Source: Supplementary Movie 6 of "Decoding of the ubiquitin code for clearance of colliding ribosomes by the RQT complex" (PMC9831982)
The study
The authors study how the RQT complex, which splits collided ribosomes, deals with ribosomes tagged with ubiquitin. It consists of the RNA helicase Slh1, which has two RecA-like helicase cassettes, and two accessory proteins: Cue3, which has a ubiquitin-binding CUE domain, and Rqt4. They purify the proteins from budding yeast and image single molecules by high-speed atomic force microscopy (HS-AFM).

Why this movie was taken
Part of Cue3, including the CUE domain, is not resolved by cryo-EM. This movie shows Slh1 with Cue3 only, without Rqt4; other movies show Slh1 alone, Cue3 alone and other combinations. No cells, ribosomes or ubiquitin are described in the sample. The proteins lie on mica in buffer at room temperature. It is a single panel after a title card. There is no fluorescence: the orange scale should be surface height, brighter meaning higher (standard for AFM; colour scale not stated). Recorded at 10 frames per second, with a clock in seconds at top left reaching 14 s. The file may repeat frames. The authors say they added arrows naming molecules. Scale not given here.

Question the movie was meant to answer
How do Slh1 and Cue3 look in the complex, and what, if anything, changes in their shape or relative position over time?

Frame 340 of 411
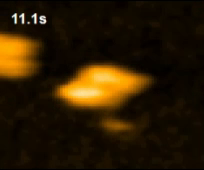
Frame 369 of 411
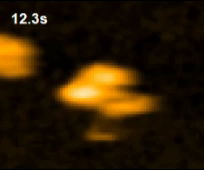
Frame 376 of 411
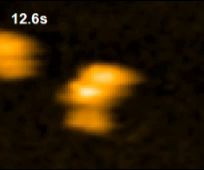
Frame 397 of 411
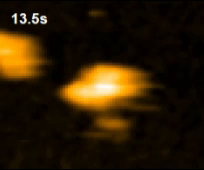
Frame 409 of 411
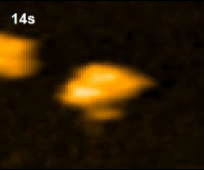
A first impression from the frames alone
Rare far-side Cue3 state follows the N-terminal patch moving there first. Through the sheets Cue3 works on one side of Slh1. At 12.5 s the low patch lies beyond the lower lobe, away from the arm, while Cue3 still reaches out on its usual side. At 12.6 s that arm is gone and a broad body at about Cue3's height stands at the patch's place; at 13 s it is joined to the lobe by a thicker neck. The notes see it break up by 13.2 s, leaving the small patch. The order (patch, then Cue3, a hold of about 0.4-0.5 s, release) is what a transient contact between Cue3 and Slh1's N-terminal region would give. The human relatives bind through the matching region (PMC7608686). Chance overlap on mica, or the N-terminal region itself rising, also remain possible. It is a single event.

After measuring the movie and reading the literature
Cue3 briefly swings to Slh1's other side
Once in this 14-second movie, a body that is very probably the ubiquitin-binding protein Cue3 leaves its usual side of the helicase Slh1 and sits beneath it for about half a second where a small flexible patch had just been, but the patch came there at least seven other times without Cue3 following, and the authors' plots appear to include the move.

Cue3 carries the CUE domain that reads ubiquitin, and its reach around Slh1 decides which ubiquitin it can catch. The first reader saw Cue3 move to Slh1's far side just after a low patch, assigned by the authors to Slh1's N-terminal region, had moved there.

The decisive test, Slh1-deltaN with Cue3, cannot be run because no such movie exists. The test that could be run went against the patch as cause: it visited that side in up to 8 episodes and Cue3 followed once; at a stricter cut, 0 of 3.

The event itself is real, once. At 12.5 s the arm is on the right and a low patch lies beneath the lower lobe; in six of 141 distinct scans (12.6-13.1 s) a broad body stands there. Its area is 37-67 nm2 against at most 10.7 nm2 in the other 135 scans. Signal rises there as it falls on the right, and the total barely changes. The grey level is close to the arm's and well above the patch's. So the mover is very probably Cue3, though a bare right side alone proves little: 10 of 135 other scans share it. No body of this size stands there in either movie without Cue3; smaller lower-left bulges do occur.

In the one other complex movie with Cue3, a Cue3-like body lies below Slh1 in 63 of 86 early scans and 0 of 49 late. Molecule, orientation and Rqt4 differ, so this is support and not a replicate. In its late part, material below Slh1 and Cue3 on the right coexist in 47 of 49 scans, so the patch's presence does not hold Cue3.

What remains for a contact is the six-scan stay, the order in one event, a weak 2.6 s signal after an earlier patch visit, and the nanomolar bond between the human counterparts (PMC7608686). That bond would predict a lasting clasp. The yeast ribosome structure does not observe Slh1's N-terminal domain (PMC9938168).

The paper does not describe the event, but Fig. 4b has a plateau at the same time and distance (mine 10.9-12.7 nm), and Fig. 4f has a separate cluster of Cue3 centres below the lower lobe. Linking that cluster to this event is inference. The text already says Cue3 moves around Slh1 within a limited range.

Best reading: a tethered Cue3 swinging within a range already plotted, overlapping the patch by chance. The swap is seen; identity is inferred; the cause of the stay is untested. Only the order of one event is left as new, so the score is low.

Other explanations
1. Transient specific contact between Cue3 and Slh1's N-terminal region (first reader), about 18%. For: patch there two scans earlier, a six-scan stay, the weak 2.6 s signal after the 2.3-2.4 s patch visit, and binding of the matching human regions (Kd 3.5 nM). Against: 1 of 8 episodes followed, 0 of 3 at the stricter cut; patch and arm positions uncorrelated, 66 blobs, r -0.08 to 0.05; in late Movie 8, material below Slh1 and Cue3 on the right coexist in 47 of 49 scans at the low threshold and 32 of 49 at the high one. A nanomolar bond would predict a lasting clasp rather than a short touch (inference). Yeast cryo-EM places Cue3 1-297 between the cassettes and does not observe the Slh1 N-terminal domain.

2. The N-terminal region itself rises, about 5%. For: the place. Against: the right arm vanishes together with it. In Slh1 alone the largest compact excesses are 51 and 43 nm2 but on the upper/right edge; lower-left ones reach about 30 nm2 (f92). In Slh1-deltaN small lower-left excesses also occur (f257, f260; my nm2 values there used the wrong scale and are not quoted).

3. Tip artefact or stray molecule, about 4%. For: streaks at 13.1-13.3 s. Against: five smooth consecutive scans, steady neighbour, total signal within 1 SD.

4. The low patch is Cue3's own CUE or C-terminal module, about 3% as cause. Detached low blobs occur in 71 scans here and 13 in Slh1 alone, so it is not excluded.

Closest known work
PMC9831982 (source, opened): same movie, Cue3's range stated and plotted. Left as new: only the order patch-then-Cue3 in one event.

PMC7608686 (opened, passages): human ASCC3 1-207 clasps ASCC2 1-434; Kd 3.5 nM for the full N-terminal region. Same regions by homology; stable crystal complex, no motion.

PMC9938168 (opened, passages): yeast RQT on ribosomes, Cue3 1-297 wedged between the cassettes, CUE and C-terminus unseen, Slh1 N-terminal domain not observed. Static.

PMC10076317, PMC7447978, PMC12752688: search results only, not opened. Searches: checks.

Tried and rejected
Repeated frames as cause of the hold: rejected. Drift or splice: neighbour and total signal steady. Whole-movie patch-arm coupling: none, n = 66. Patch visits predicting Cue3 visits: 1 of 8, or 0 of 3. First comparison with Slh1 alone failed on a scale-bar line and was rerun. First right-side count in the trimer covered Slh1 itself and was useless; redone with the core located first. The trimer lower-side count depends on where the window starts: 69, 63 or 44 of 86 early, 2, 0 or 0 of 49 late.

